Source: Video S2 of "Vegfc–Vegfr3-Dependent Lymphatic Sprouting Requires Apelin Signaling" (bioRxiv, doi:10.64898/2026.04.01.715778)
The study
The authors use mutants, transgenic reporters and live imaging of zebrafish embryos to ask how the Apelin ligand and its receptor Aplnrb relate to Vegfc–Flt4 signalling while vessels sprout in the trunk.

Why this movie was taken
It tests the effect of extra Vegfc on an aplnrb reporter. Venus-PEST (green) reports aplnrb promoter activity; kdrl:HsHRAS-mCherry (shown white/grey) marks endothelial membranes. prox1a:KALTA4 drives UAS transgenes, here UAS:vegfc. The opening card lists no UAS:vegfc and is probably a control; a Vegfc section probably follows, but this is not certain from the two frames seen. The trunk vessels studied are the intersegmental vessels, dorsal aorta and posterior cardinal vein. Confocal time-lapse at 28.5 °C; the card says 30–54 hpf (the caption says 30–48 hpf). A clock printed in the frames reads about 23 h 19 min at the end and may restart between sections. Scale bar 50 µm.

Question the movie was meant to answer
Does the aplnrb reporter signal differ between embryos with and without forced Vegfc expression, and if so, in which vessels and when?

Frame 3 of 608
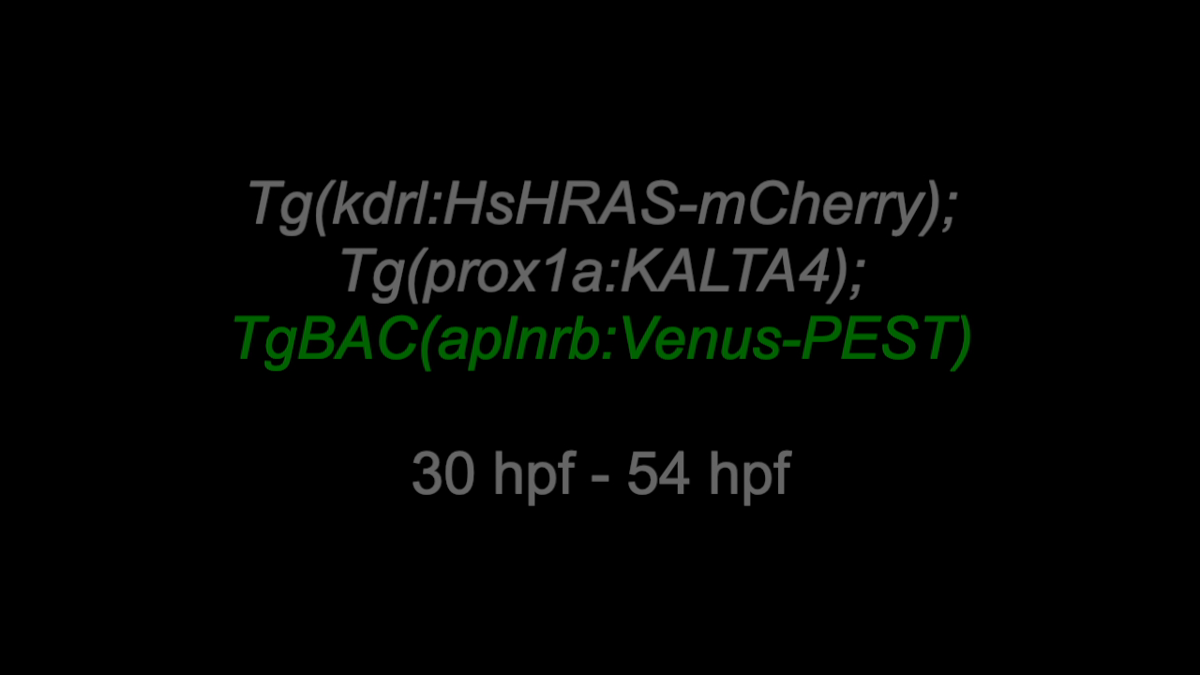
The system is the zebrafish trunk vasculature as its veins prepare to sprout. From other work, by about 30 hpf endothelial cells from the dorsal aorta have already built the primary intersegmental vessels. Over the following hours Vegfc activates its receptor Flt4 on cells of the posterior cardinal vein, which send out secondary sprouts. Some of these join intersegmental vessels and turn them into veins, while others give rise to lymphatic precursors, many of which express Prox1, at the horizontal myoseptum. Aplnrb is a G-protein-coupled receptor for Apelin, and the question is whether Vegfc alters its expression.

Venus-PEST is degraded quickly, so its level should follow recent aplnrb promoter activity, with some lag, in both directions; it does not report receptor protein or signalling. The membrane mCherry shows which vessel each signal belongs to.

No tissue is visible yet: the opening card gives only the genotype and the 30–54 hpf window, which spans secondary sprouting. It lists the prox1a:KALTA4 driver but no UAS:vegfc, so these embryos probably have only their own Vegfc and serve as the baseline. Where aplnrb is active at the start cannot be judged from this frame.

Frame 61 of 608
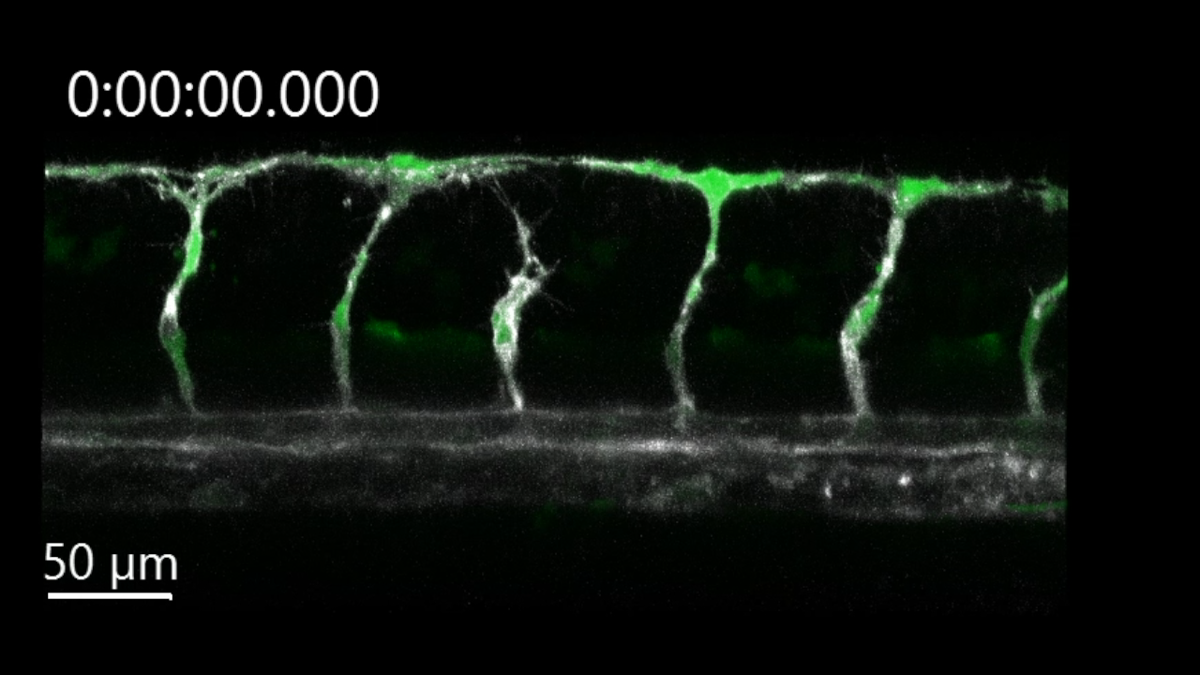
At the start of imaging, the aplnrb promoter is most active in the recently sprouted vessels and much less so in the axial vessels they grew from. Venus is brightest where several intersegmental vessels branch into the dorsal longitudinal vessel, and patchy along their stalks, so neighbouring endothelial cells differ in recent promoter activity. The dorsal aorta and posterior cardinal vein are outlined by mCherry but carry little Venus. This fits other zebrafish work linking aplnrb to angiogenic endothelium.

One intersegmental vessel lags: its leading end is still thin and bristling with filopodia reaching toward the dorsal vessel, with moderate Venus in the cell body behind. Primary sprouting is therefore not quite finished here, which qualifies the earlier note.

No secondary sprout is evident from the vein, so its low Venus is a useful pre-sprouting baseline. Faint Venus-channel patches near the horizontal myoseptum lack endothelial mCherry and are probably non-vascular cells or autofluorescence.

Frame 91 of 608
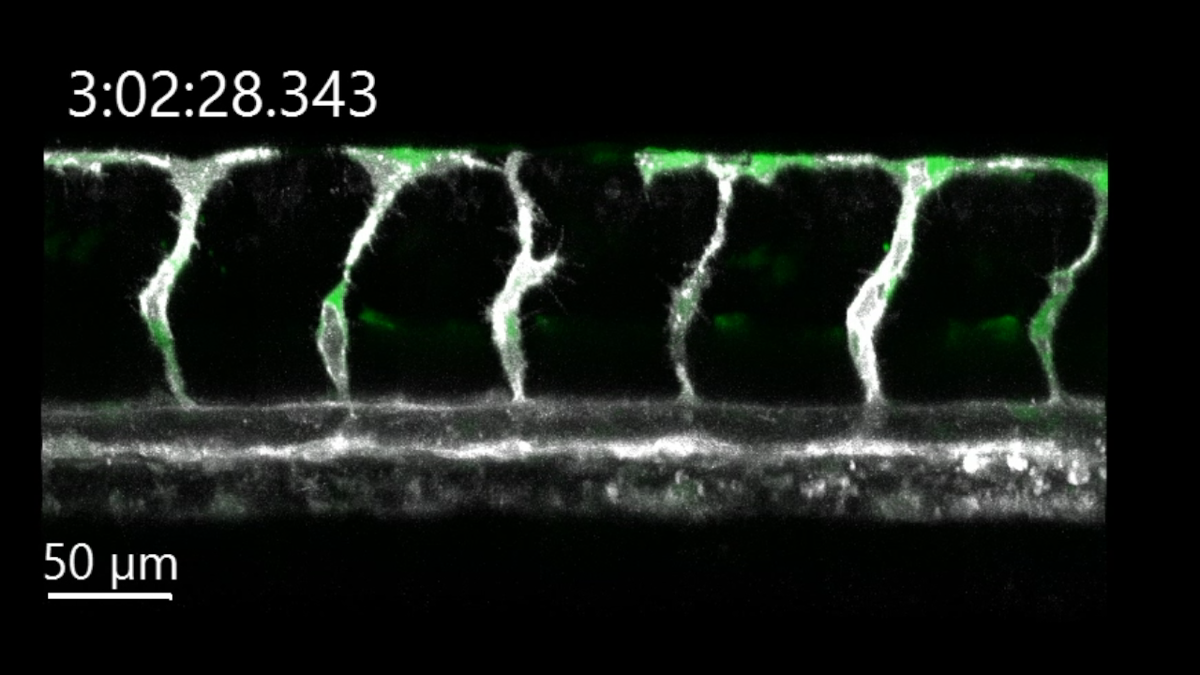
The intersegmental vessels are finishing their dorsal network and maturing from sprouts into tubes. The lagging vessel's leading cell extends a thin process that reaches the dorsal vessel by about 2 h and looks thicker by 3 h, so primary sprouting now seems nearly complete. It keeps a filopodia-bearing side protrusion partway up. Oval, membrane-bounded spaces appear in several stalks; these could be opening lumens or the nuclear regions of cells, and no blood flow is visible to decide.

Venus stays concentrated in dorsal junctions and individual stalk cells, so aplnrb promoter activity probably persists in these vessels. The aorta and vein remain low apart from a faint patch near the base of the last intersegmental vessel, and no clear venous sprout is visible.

mCherry dips and then brightens in nearly all vessels together, probably from acquisition or display, so Venus masked beneath it is not evidence of promoter shutdown. The apparent dorsal breaks probably reflect tissue drifting out of the imaged volume.

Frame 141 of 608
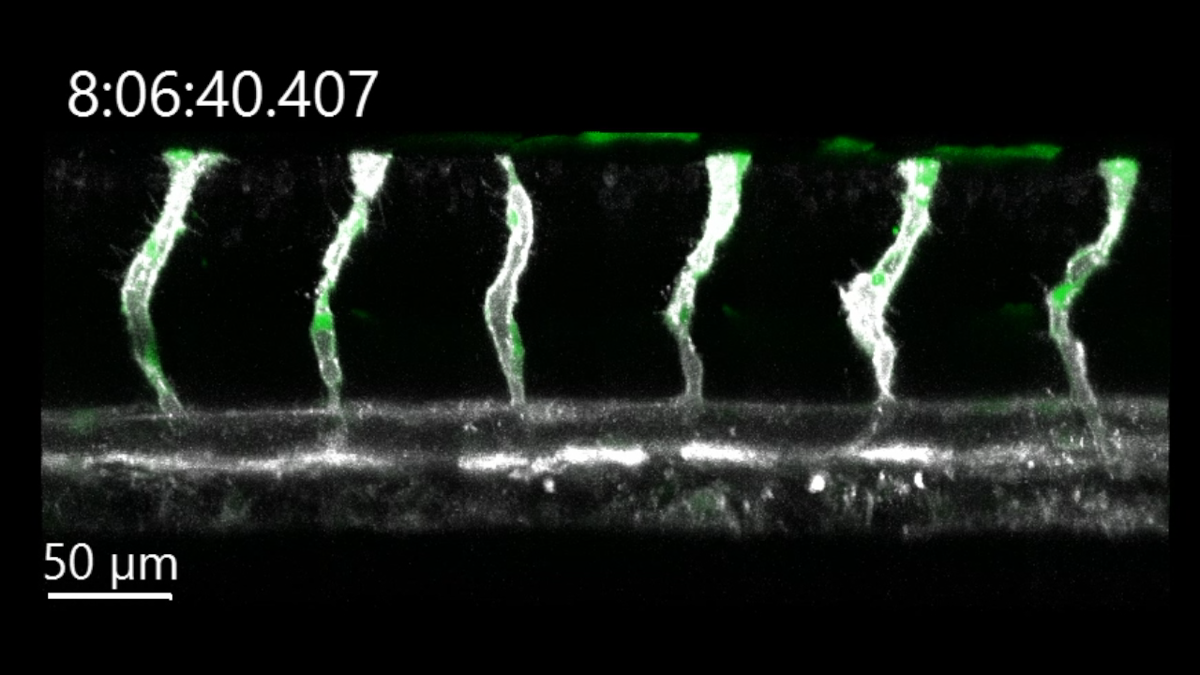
Secondary sprouting has probably begun. From about 6 h, a faint mCherry-lined strand crosses the side of the aorta from the venous region below the last intersegmental vessel, and by 8 h it climbs above the aortic roof beside that vessel's base. This is near the expected time (about 38 hpf if the clock starts at 30). Below the second vessel another strand links the aortic floor to the vessel's base by 5–6 h, and a fainter one lies below the fifth. Whether these sprouts have joined the arteries or will form lymphatic precursors is unclear.

The strands carry little Venus, and the vein stays low, so early venous sprouting here occurs without strong aplnrb reporter activity. Venus instead persists in individual intersegmental cells, notably one at the last vessel's bend, beside the sprout's path.

Beneath the aortic floor, rounded mCherry-bright cells cluster in a different place each hour from 4 to 7 h, while flat bright cells line the floor. They could be emerging blood stem cells or passing blood cells.

The third vessel has retracted its side protrusion and now shows paired walls, suggesting a lumen. The dorsal vessel loses mCherry but keeps Venus at the image edge, so this is probably channel cropping, not regression.

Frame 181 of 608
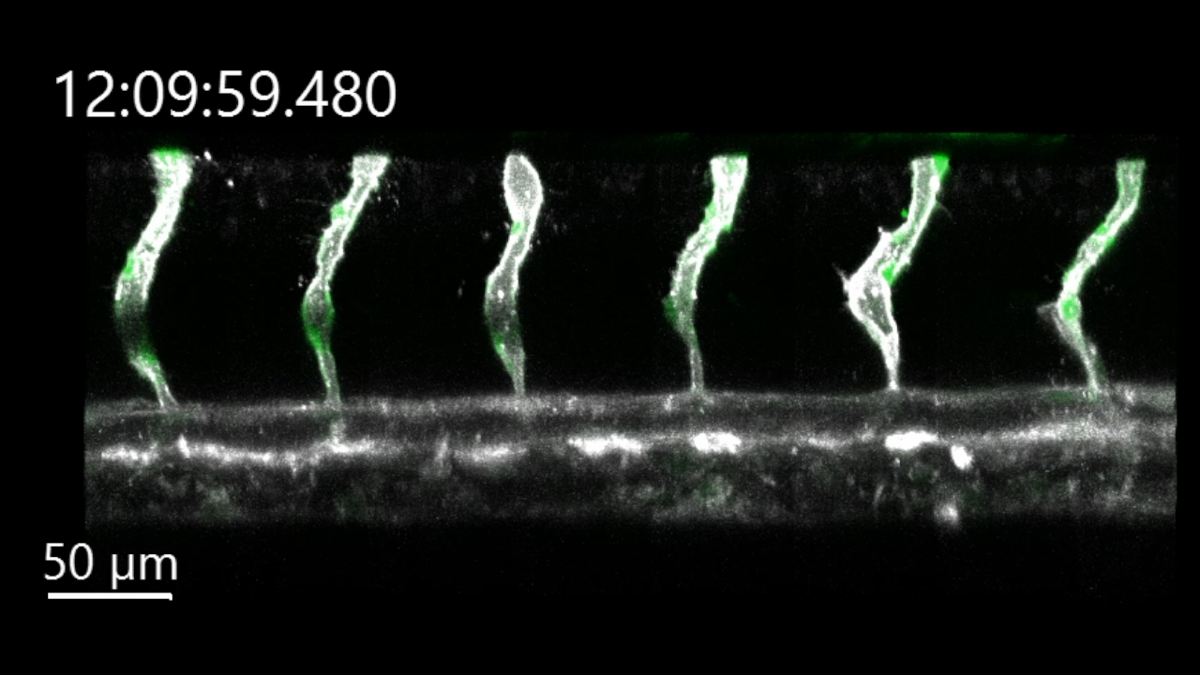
The venous sprout beside the last intersegmental vessel has probably climbed to the level of the horizontal myoseptum. At about 9 h filopodia fan out at that vessel's bend; by 10 h a pointed protrusion extends sideways there, then shortens to a stub by 12 h. A Venus-poor strand runs from it down to the base, alongside a Venus-bright cell. This fits a lymphatic precursor probing for a path, but a side branch of the artery is possible, since its origin was not tracked continuously.

The strand below the second vessel thickens by 11 h into a curved link from the aortic floor to the vessel's base, probably a second venous sprout touching the artery. It too carries only a trace of Venus, and the vein stays low. In other zebrafish, most secondary sprouts first contact the artery and only later stay as veins or detach towards lymphatics (PMC6737902), so contact alone does not settle its fate.

Lumen formation probably continues: the fifth vessel's bulge hollows with fewer filopodia, and the third vessel's upper end, filopodia-rich at 10 h, swells into a membrane-bound bulb. Rounded mCherry-bright cells persist below the aortic floor. The dorsal Venus loss coincides with an image shift, so it is not evidence of promoter shutdown.

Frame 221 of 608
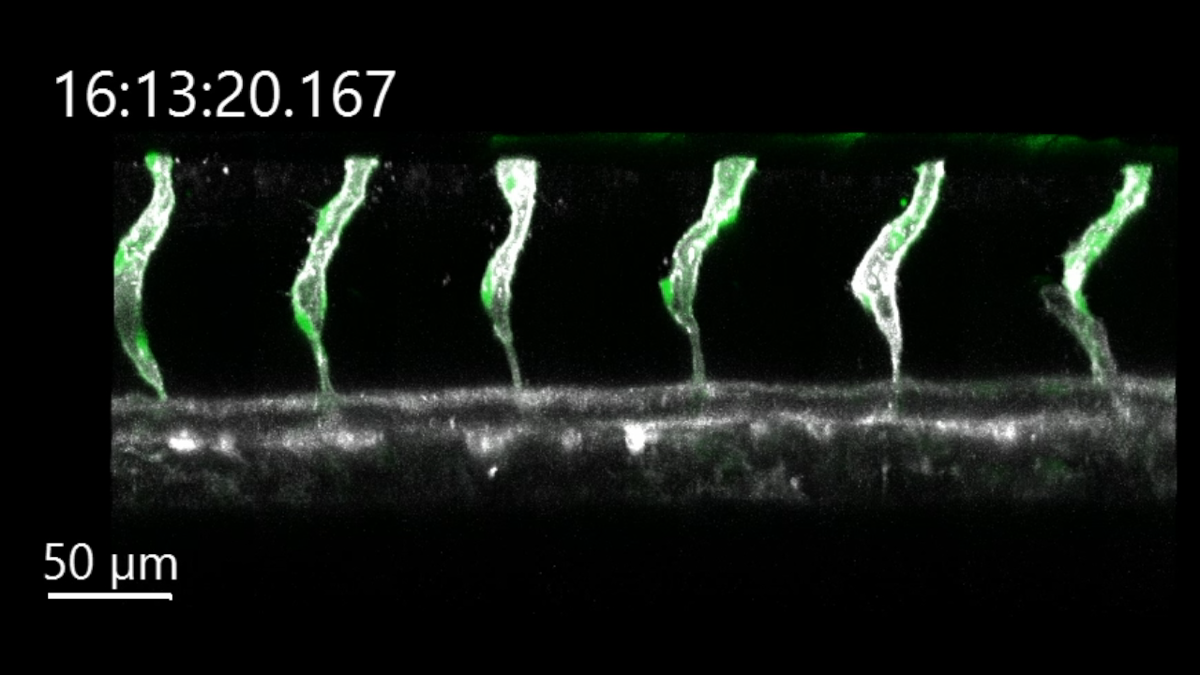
The aortic floor is probably releasing blood stem cell precursors. Flat, mCherry-bright cells lie along it at 12–13 h; the rounded cells seen below it since the first hours become more numerous by 15 h, some within the venous region, and are sparser at 16 h. They carry no clear Venus. In other embryos with this reporter, aplnrb-negative cells bud from the aortic floor and enter the vein (PMC12936188), which favours endothelial-to-haematopoietic transition. Hourly views cannot trace each cell, so passing blood cells remain possible.

Beside the last intersegmental vessel, the Venus-poor strand can be followed across the aorta toward the vein at 14–15 h, favouring a venous sprout over an arterial side branch. By 16 h it is broader, with a blunt, persistent end; whether it joins the artery remains unresolved. A thin strand with faint Venus also crosses the aorta below the fifth vessel from 15 h, perhaps another sprout.

The fifth vessel loses its filopodia by 16 h, and the third's upper bulb narrows, suggesting stabilising tubes. Yet Venus intensifies in mid-stalk cells of the third and fourth vessels, so aplnrb promoter activity apparently outlasts sprouting, while the vein stays low.

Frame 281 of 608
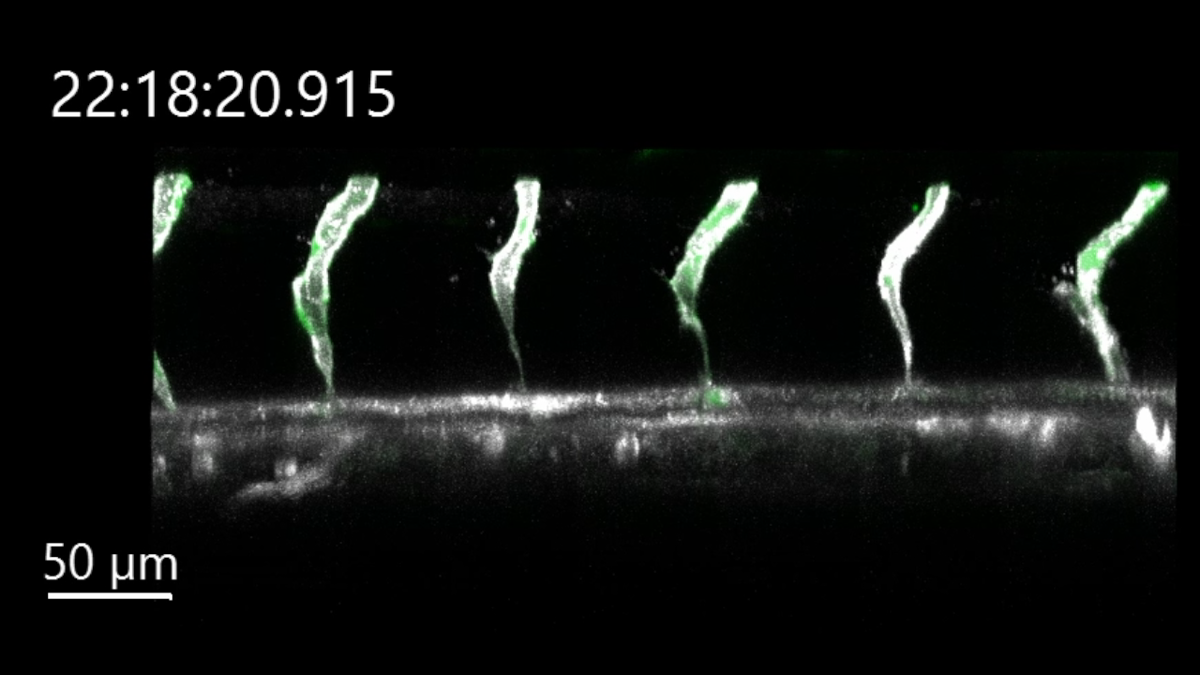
The trunk arteries are settling into slim tubes, with aplnrb reporter activity falling in some but not all. By 22 h the fifth vessel's mid-stalk bulge has narrowed, and both it and the third vessel retain little visible Venus, although brighter mCherry may mask some. The second, fourth and last keep Venus-positive cells, so any promoter decline is uneven between vessels.

The strand beside the last vessel stops advancing. Venus shows at its tip at 18–19 h, but mCherry dims in all vessels at 18 h, so this may be weak Venus unmasked, or overlap with a neighbouring cell, rather than a burst of promoter activity. By 20 h the tip is a Venus-poor club that stays at the bend, with small mCherry-bright specks beside it by 22 h. Its link across the aorta fades, so its fate remains open.

A Venus patch appears at the fourth vessel's aortic base at 21–22 h, perhaps an arterial cell or a new sprout.

Rounded bright cells keep appearing below the aortic floor through 20 h; they may be blood stem cell precursors or passing blood cells. The vein remains Venus-poor.

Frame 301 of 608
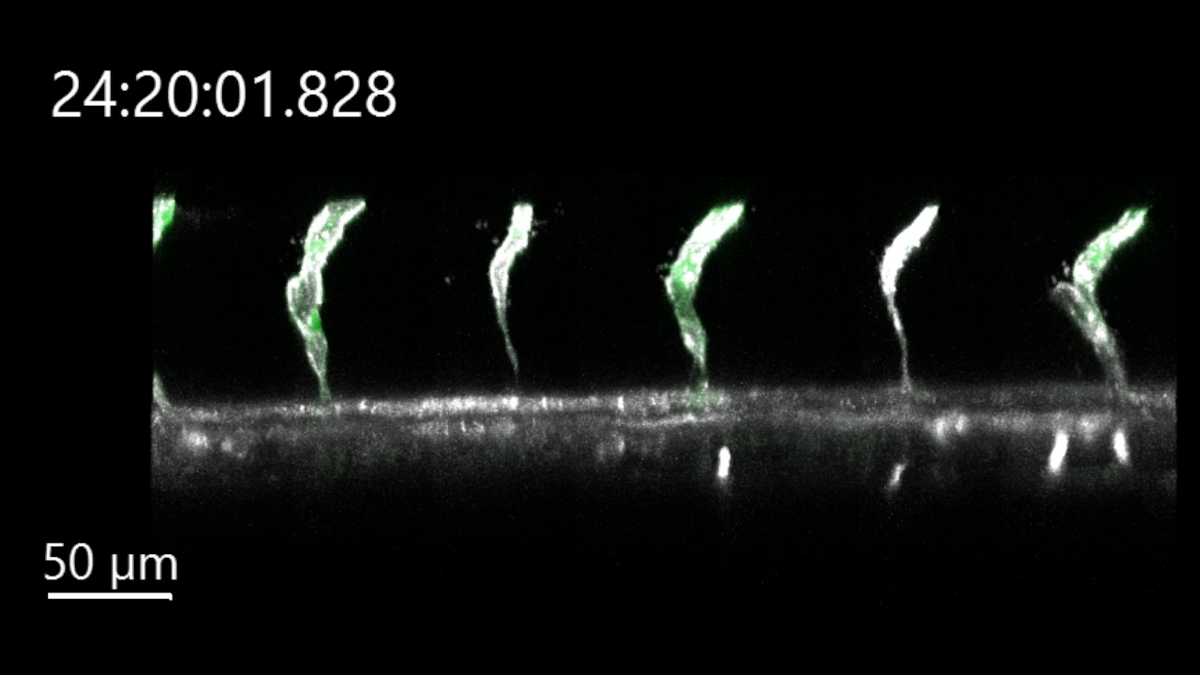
As this baseline recording nears about 54 hpf, the intersegmental vessels are still remodelling, in opposite ways. The fourth vessel's lower stalk widens from mid-stalk downward, nearly reaching the aorta, while the Venus patch at its base fades. Its Venus-positive cell may be spreading or moving toward the aorta, or a lumen may be opening. In contrast, the fifth vessel's double-walled lower stalk thins to a strand, as the third's already has, suggesting lumen narrowing or upward cell movement.

Venus persists in the second, fourth and last vessels, but is scarcely visible in the third and fifth; the vein stays low. Uneven aplnrb promoter activity therefore outlasts primary sprouting.

Beside the last vessel, the Venus-poor strand remains continuous, with its tip hooked against the bend. It may be joining the artery, though overlap is possible.

Very bright, elongated cells appear in the venous region, probably haematopoietic precursors or passing blood cells.

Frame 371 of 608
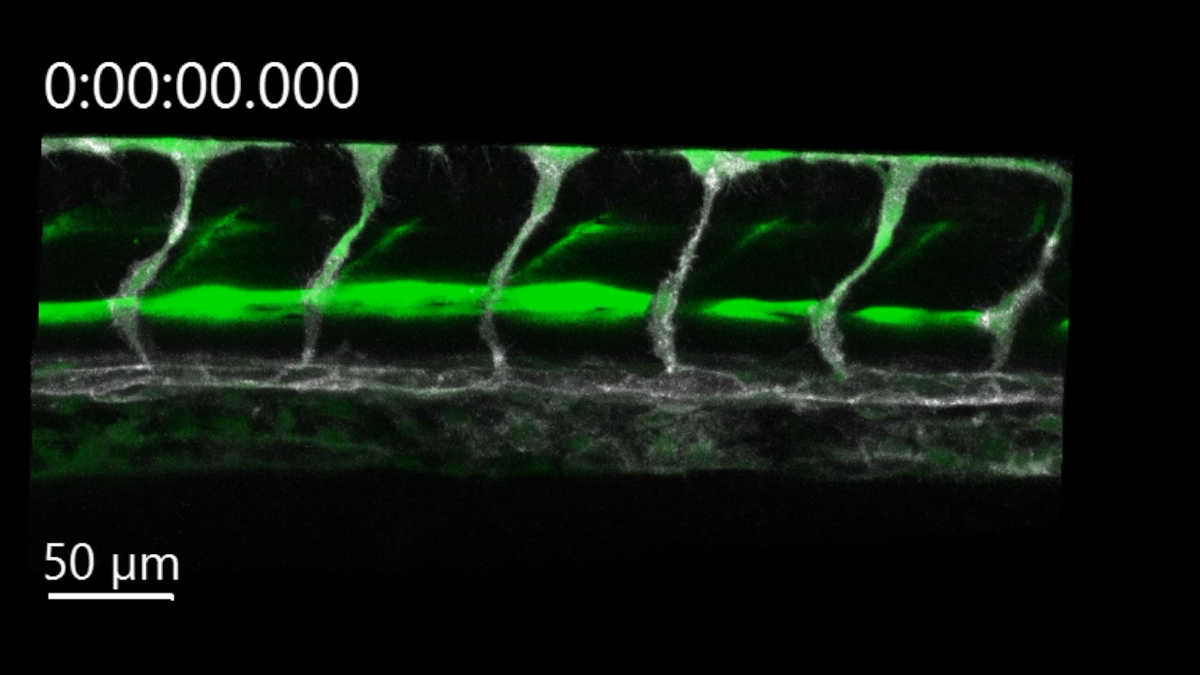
A second embryo, carrying UAS:vegfc with the same prox1a:KALTA4 driver according to the card that precedes it, now replaces the baseline one. The clock has restarted at about 30 hpf, so differences from the last frame are not changes over time. The comparison now tests forced Vegfc, which should come from prox1a-expressing cells.

The intersegmental vessels have reached the dorsal longitudinal vessel, which still extends filopodia. As in the baseline embryo, Venus is strong in dorsal junctions and some upper stalks, while the lower stalks and aorta carry little. The venous region already shows faint, diffuse Venus patches, about three times the baseline embryo's level at the same time. This may be early aplnrb promoter activity in the vein, but background is possible. No clear secondary sprout is visible.

The most striking difference is an intense band along the horizontal myoseptum, split into segment-long spindles, with oblique streaks above. This looks like muscle, and skeletal muscle is known to express prox1 (PMC11128278). The baseline embryo, without UAS:vegfc, shows weaker patches at the same level, so the signal need not come from the UAS transgene. Without endothelial mCherry, it cannot be read as aplnrb activity in vessels.

